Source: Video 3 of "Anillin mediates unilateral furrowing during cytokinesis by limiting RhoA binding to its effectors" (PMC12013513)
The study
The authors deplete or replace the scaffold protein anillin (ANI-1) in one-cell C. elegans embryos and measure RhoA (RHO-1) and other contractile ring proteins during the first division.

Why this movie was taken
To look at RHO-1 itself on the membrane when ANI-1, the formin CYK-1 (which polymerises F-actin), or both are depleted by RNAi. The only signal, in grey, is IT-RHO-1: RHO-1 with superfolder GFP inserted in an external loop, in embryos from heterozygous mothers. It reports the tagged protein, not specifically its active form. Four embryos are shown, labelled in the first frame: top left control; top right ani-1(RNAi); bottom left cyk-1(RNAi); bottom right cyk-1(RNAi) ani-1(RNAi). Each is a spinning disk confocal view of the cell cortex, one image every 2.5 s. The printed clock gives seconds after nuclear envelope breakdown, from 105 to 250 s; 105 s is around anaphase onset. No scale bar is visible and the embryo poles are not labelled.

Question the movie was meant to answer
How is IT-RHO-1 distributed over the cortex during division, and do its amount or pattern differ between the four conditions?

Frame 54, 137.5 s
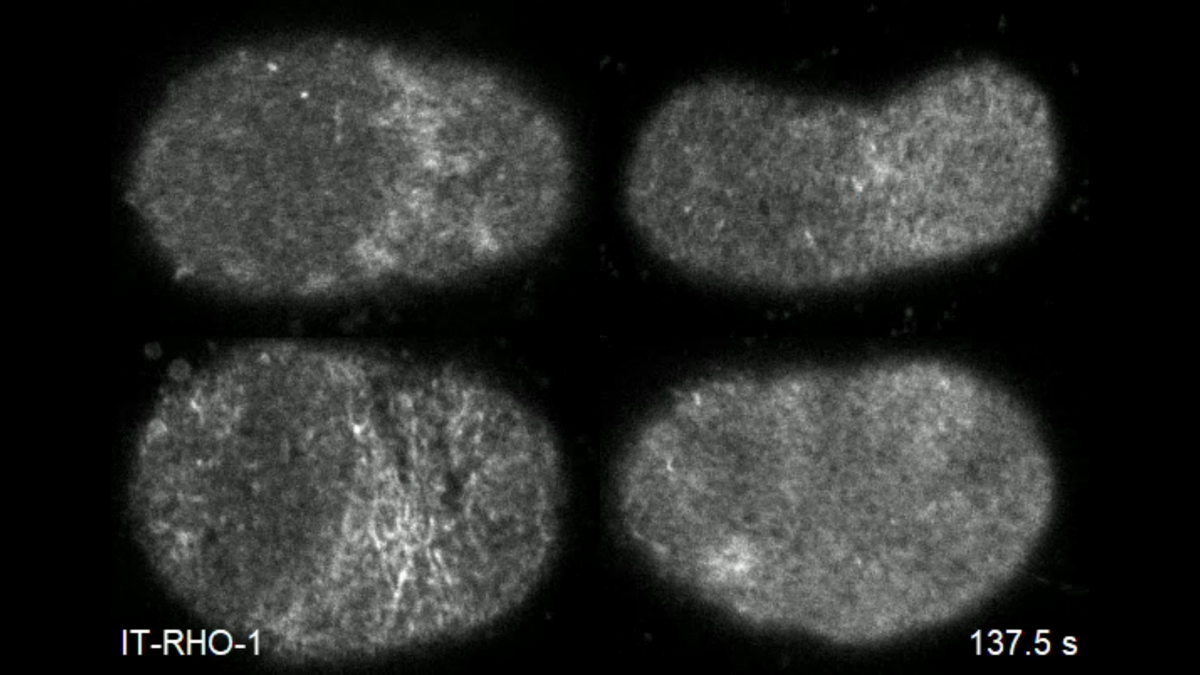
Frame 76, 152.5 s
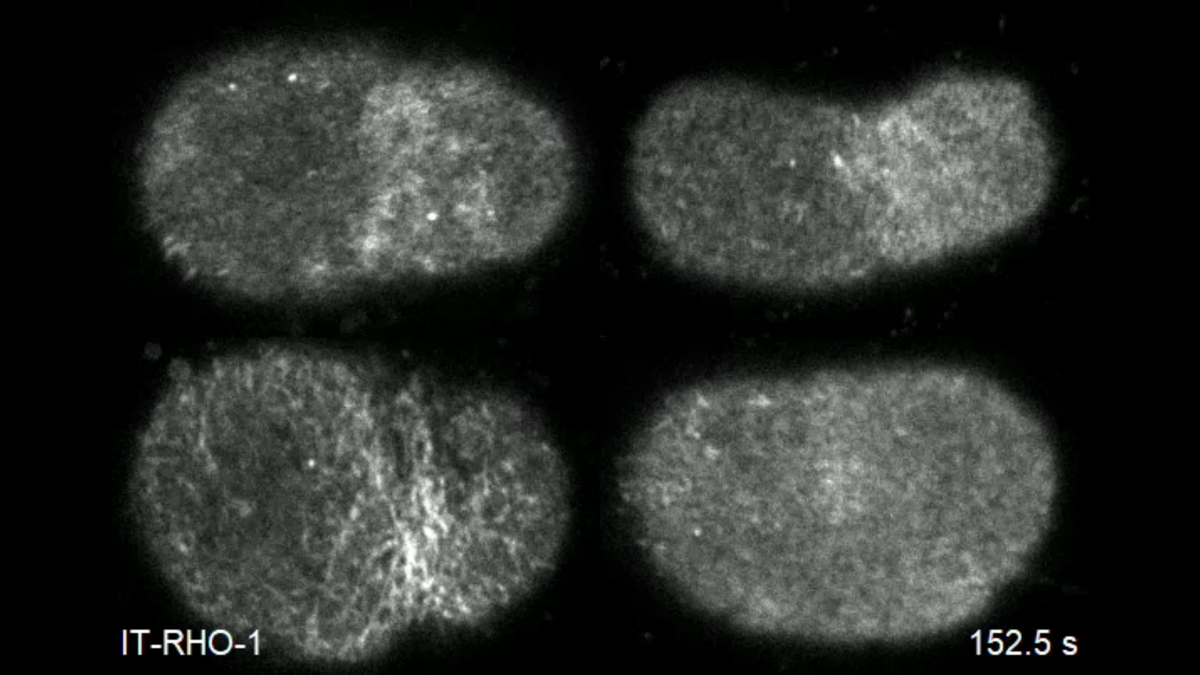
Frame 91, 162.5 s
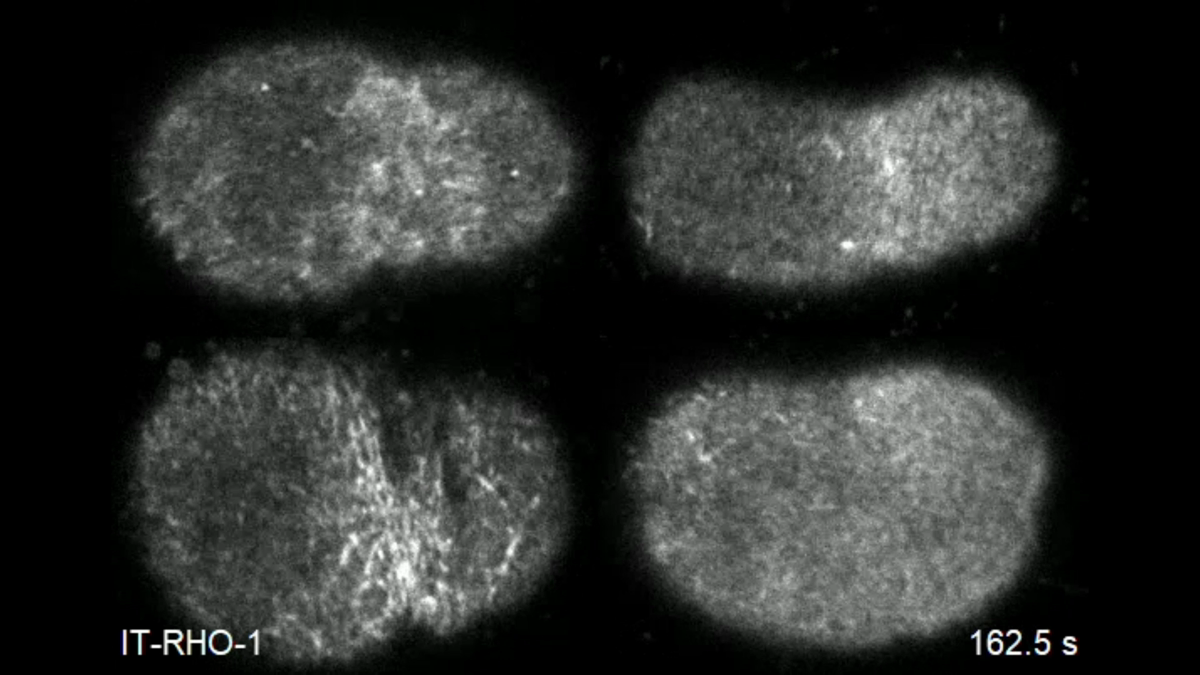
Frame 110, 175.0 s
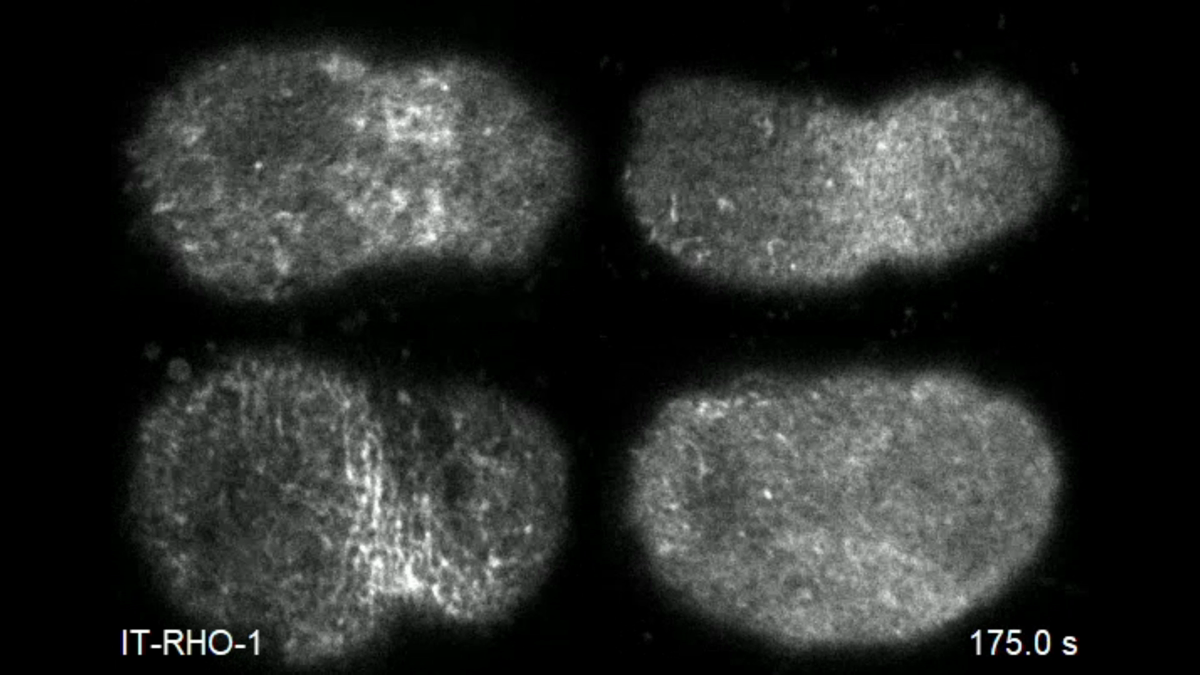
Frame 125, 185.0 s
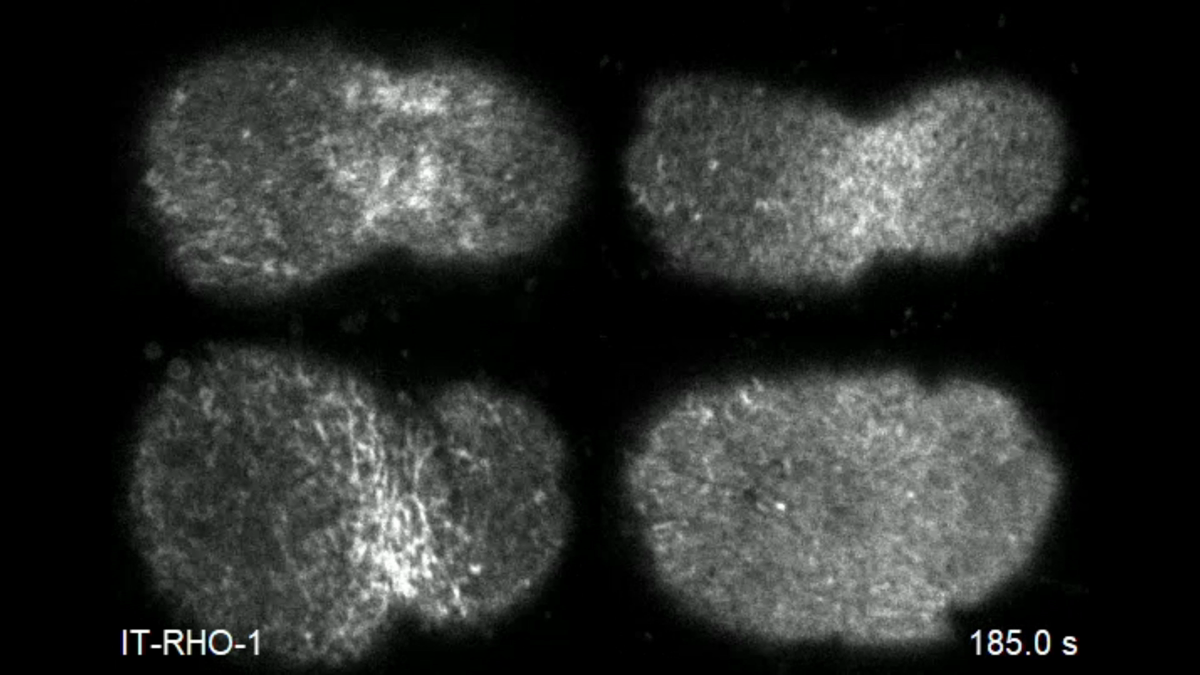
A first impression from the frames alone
RHO-1 first fills the presumptive posterior half, with a sharp edge at the future furrow, before narrowing to the equator. Seen: the zone begins as half-cell enrichment with an abrupt border on the larger-cell side and a graded side toward the other pole. It later collapses to the equator. The border is near the final furrow, so one edge is set early and the other is cleared later. It occurs with and without ANI-1. Established: the spindle is displaced posteriorly, and ECT-2 is reported to be reduced on the posterior cortex at anaphase. Inference: total RHO-1 on the membrane may be set by polarity, RhoGDI extraction or GAPs rather than simply by its activator, and the two edges of the zone may be positioned by different mechanisms.

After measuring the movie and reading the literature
RhoA zone transiently spreads toward the embryo's rear
In three of four worm eggs in this movie, tagged RhoA on the membrane is for a time higher toward the rear than the front, but only the one anillin-depleted egg fills its rear half before the furrow band forms, and the skew is already plotted in the paper.

Tests that would decide the mechanism, a membrane marker, ECT-2 co-imaging, par mutants and spindle shifts, are not in this paper and could not be run. What follows is a description.

The first reader saw RHO-1 fill the presumptive posterior half, with a sharp border at the future furrow, then narrow, in control and ani-1(RNAi). A transient posterior excess is present in 3 of 4 embryos in the movie, but the half-cell phase precedes the band in only 1 of 4, the ani-1(RNAi) embryo.

In control, a local band appears first, near 67% of length; at 125 s it is 1.3 times anterior while the posterior cap equals anterior. The cap then rises to 1.27 at 170 s and returns to parity by 195 s. The exact size depends on the box used (up to 1.40). In ani-1(RNAi), the cap has 85% of the peak's elevation at 115 s and 10% by 195 s. That embryo is bent and already 1.2 times brighter posteriorly at 107.5 s, so an optical contribution is possible.

The anterior border lies near the later furrow at 135-140 s but is not fixed: it ends further anterior in both embryos tracked, with a noisy, non-monotonic course in control. The premise of one edge set early is therefore weak.

The paper already plots the skew. Fig. 3B averages show an off-centre peak and posterior tail, flatter posteriorly after ani-1(RNAi); the control band is present at 105 s (n=18), so no general half-cell stage is seen. The passages I read do not comment on it. In ROK and NMY-2 movies, 0 of 4 embryos show a half-cell stage before a band.

On mechanism, ect-2(RNAi) flattens the profile, so the activator is needed. After rga-3/4(RNAi) the profile inverts, but those embryos are badly deformed. Latrunculin-treated controls keep a posterior skew, arguing that actin flow does not create it; latrunculin-treated ani-1(RNAi) embryos are nearly flat at the same times, which speaks against a simple anillin-independent skew. Published anterior-directed flow could help the later shift; I did not measure it. A membrane probe is reported to be anteriorly enriched, against excess posterior membrane, but rising posterior contrast in control leaves focus open. ECT-2 is reported to leave the posterior cortex, so a posterior surplus is mildly puzzling. RhoGDI and PAR control are untested, and N-terminally tagged RHO-1 reportedly lacks equatorial enrichment (legend only).

Verdict: partly confirmed, visible in the paper's own averages, mechanism undecided, modest interest.

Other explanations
1. GAP patterning (RGA-3/4 lowers anterior RHO-1). For: the rga-3/4(RNAi) mean (n=10) inverts, anterior about 1.05 vs posterior 0.85-0.93 at 105-135 s, by eye. Against: embryos badly misshapen, levels rise throughout; inversion may just unmask anterior ECT-2. About 20%; may act together with the main explanation.

2. Focal tilt or excess posterior membrane (single z-plane, bent ani-1 embryo). For: 1.2x offset at 107.5 s in ani-1; in control, relative fine contrast becomes higher posteriorly (0.106-0.129 vs 0.091-0.114 at 135-165 s), so better posterior focus is not excluded. Against: the ratio rises and falls; in ani-1 relative contrast is lower posteriorly; a 10-plane projection still shows skew in LatA control; a PH probe is reported anteriorly enriched and stable (PMC9799973). About 15% as the main cause; likely contributes to the ani-1 offset.

3. RhoGDI extraction or PAR control: untested here; about 5%.

4. Tag effect: IT-RHO-1 homozygotes are nearly sterile; N-terminal GFP::RHO-1 reportedly shows no equatorial enrichment (legend only). Untagged RHO-1 is unknown; no probability assigned.

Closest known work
Nearest: PMC12013513 (source, opened): mean IT-RHO-1 profiles with the same off-centre peak and posterior tail. Left as new: only the timing and edge movement between its four plotted time points, from single embryos.
PMC9799973 (opened, searched passages): ECT-2 displaced from the posterior ~35% in anaphase; PH probe anteriorly enriched. Same embryo and stage; opposite direction, GEF not RHO-1.
PMC12188313 (opened, searched passages): AIR-1/ECT-2/myosin model; omits RHO-1 as a variable.
PMC7546906 (opened, searched passages): anterior-directed flow, faster posteriorly; actin, not RHO-1.
PMC6063732 (opened, searched passages): more cortex enters the ring from the posterior side; myosin and flow.
PMC4552957 (opened, searched passages): active-RhoA biosensor tracks NMY-2 at the furrow; no early posterior phase found.
Mangal 2018, Tse 2012, Schonegg 2007, Michaux 2018: seen only as citations, not opened; they could show this phase.

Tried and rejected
'Posterior half first, then narrowing' as a rule: true in 1 of 4 embryos; in control the band precedes the shoulder and the n=18 mean has a band at 105 s. 'One edge set early': not supported, the anterior edge moves in 2 of 2 embryos tracked, though the control half-maximum is non-monotonic. Saturation and duplicate frames: excluded as causes. Focal tilt: not excluded (control posterior contrast rises; ani-1 offset from the start). ROK and NMY-2 movies: different, patchy markers, only indirect, and 0 of 4 show the half-cell-first phase.

